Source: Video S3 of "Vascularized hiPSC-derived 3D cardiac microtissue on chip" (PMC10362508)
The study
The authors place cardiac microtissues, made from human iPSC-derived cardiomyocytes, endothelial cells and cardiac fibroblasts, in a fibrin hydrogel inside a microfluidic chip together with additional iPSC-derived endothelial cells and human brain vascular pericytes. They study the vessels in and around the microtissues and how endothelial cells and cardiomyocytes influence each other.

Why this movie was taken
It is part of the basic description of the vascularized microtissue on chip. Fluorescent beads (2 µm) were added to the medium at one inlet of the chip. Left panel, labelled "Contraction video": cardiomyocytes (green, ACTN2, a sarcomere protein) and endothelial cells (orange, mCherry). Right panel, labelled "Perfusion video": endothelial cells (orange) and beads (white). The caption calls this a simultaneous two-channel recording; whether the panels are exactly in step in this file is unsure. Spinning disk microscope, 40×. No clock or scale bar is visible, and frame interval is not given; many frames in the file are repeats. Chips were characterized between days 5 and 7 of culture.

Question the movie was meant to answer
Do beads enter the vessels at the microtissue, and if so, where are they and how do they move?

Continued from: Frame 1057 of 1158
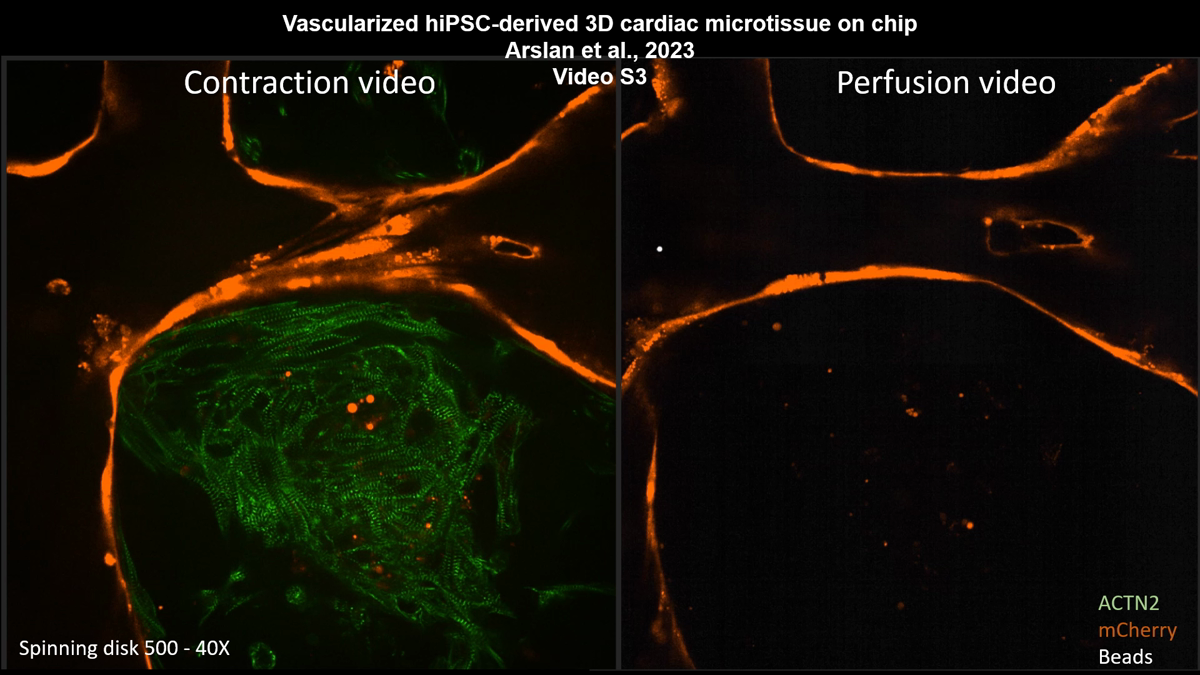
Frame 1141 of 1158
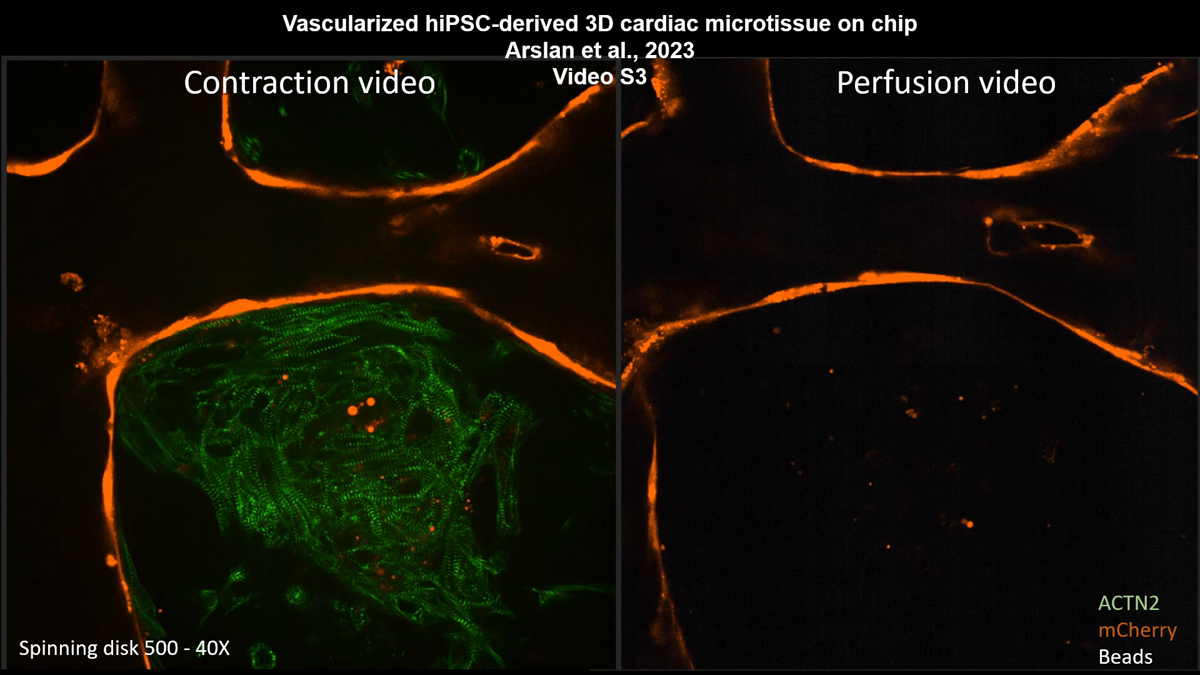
The relaxing cardiomyocytes let the vessel wall recoil, and the lumen briefly draws fluid back before the slow flow resumes. In the perfusion panel, from 1057 to 1085 the bead moves only one to two bead-widths back toward the endothelial ring and about two toward the microtissue-side wall, as expected if the lumen refills where the wall had bulged. This return is small beside the bead's forward displacement in the same beat, so inlet flow probably opposed it. From 1085 the bead reverses and moves away from the ring in nearly equal steps beside resting walls; by 1141 it is gone, most likely out of view at the edge.

This bead has thus passed along the whole visible vessel, showing an open lumen with net flow and brief beat-driven displacements. It never crossed the endothelium, so perfusion inside the microtissue is not shown.

In the contraction panel, the replayed beat ends: the sheet is gone by 1099, striations sharpen by 1113, and the tethered fragment returns.

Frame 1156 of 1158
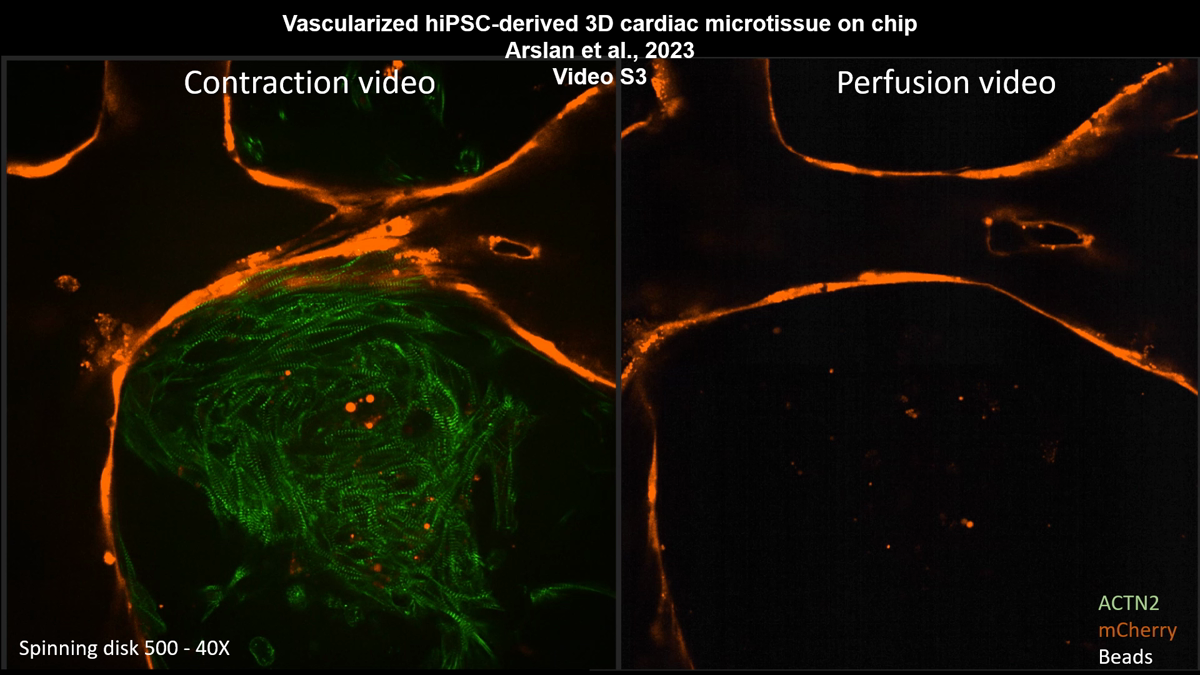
The cardiomyocytes hold the vessel's floor or roof in the optical section once more, almost certainly in the replayed beat. By frame 1143 the endothelial sheet is back, about 85 frames after the last onset and 380 after 764, matching the earlier loop join.

At 1143 the ACTN2 striations beneath the wall are smeared; by 1153 they are sharp in shifted positions, with myofibrils running under and among the sheet, and they hold still to 1156. The smear is therefore probably motion during exposure. The sharp state suggests a brief pause near peak displacement, although 1153 to 1156 show a single recorded image. The mCherry spots deeper in the tissue shift only slightly toward the vessel, so the largest movement is again at the vessel edge, in depth, or both.

The perfusion panel also shows one recorded image here, with the walls at rest and no bead in view. The movie thus supports flow through the vessel beside the microtissue, traced by one followed bead and perhaps an earlier one, but shows none inside it.

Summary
Cardiomyocytes with well-ordered, ACTN2-striated myofibrils press against an mCherry-positive endothelial vessel and deform it with each beat, while slow flow, probably driven by inlet pressure, passes through its lumen. In the contraction panel, endothelium from the vessel's floor or roof swings into the optical section near frames 4, 149 and 299, then recoils as the muscle relaxes. Later onsets (384, 528, 679; 764, 907, 1057; 1143) are the same 380-frame clip replayed, not new beats. The perfusion panel plays more slowly, with separate wall displacements starting near frames 95, 307, 551, 777 and 1005. Counted in recorded images, both panels beat about once every 15, so the rhythm agrees.

In the perfusion panel, a bead drifts inward from 142, is pushed back by 325 and again by 568, passes the endothelial ring by 673, and advances evenly to 763. A beat shifts it sideways by 811 and another forward by 1027; slight backflow follows by 1085, and it is gone by 1141, probably out of view.

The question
The movie answers this partly. Beads clearly enter the vessel bordering the microtissue: one lies in the lumen at frames 75 and 142, though these may be different beads, and one is followed from 142 until it leaves by 1141. It moves slowly, with net travel away from its entry side. While the walls rest, its steps are nearly equal: under one bead-width per recorded image before the ring, over one beside it and about two and a half just past it (679–763). Beats interrupt this drift (307–383, 551–627, 777–853, 1005–1085), and refilling of the lumen speeds the bead briefly as the wall recoils.

No bead is seen crossing the endothelium or inside the microtissue, where this plane shows only mCherry spots and no clear lumen. Perfusion within the tissue is therefore neither shown nor excluded here. In the study's companion 20× recording (Video S2), beads move in an endothelium-lined space between ACTN2-positive regions. With one bead at a time and no clock or scale bar, flow speed cannot be given.

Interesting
First, the beating tissue may act as a weak local pump or mixer. At each peak the lumen narrows by about a quarter in this plane. The bead moves backward, sideways or forward depending on whether it lies on the ring side of the bulge, over it or beyond it. I am fairly confident that beats displace fluid, but not that they add net flow. Many beads tracked with inlet pressure balanced, with and without pacing or a myosin inhibitor, would test this.

Second, wall movement is greatest at the vessel edge and small deeper in the tissue, so nearby endothelium may experience stronger cyclic strain. This is moderately certain, because movement in depth is hidden. Fast volumetric imaging could measure the strain, and stretch-responsive markers could be compared near and far from the tissue.

Third, the endothelial ring is an obstacle that the bead passes beside. It is about twenty bead images long, so at least about 40 µm, far above the 4 µm limit for transluminal pillars in the zebrafish caudal vein, where larger islands formed mainly by sprouting (PMC10706262). An island of gel left between fused vessel branches is therefore likelier than a pillar formed by splitting, but this is a guess. Z-stacks, matrix and pericyte staining, and multi-day imaging would help.

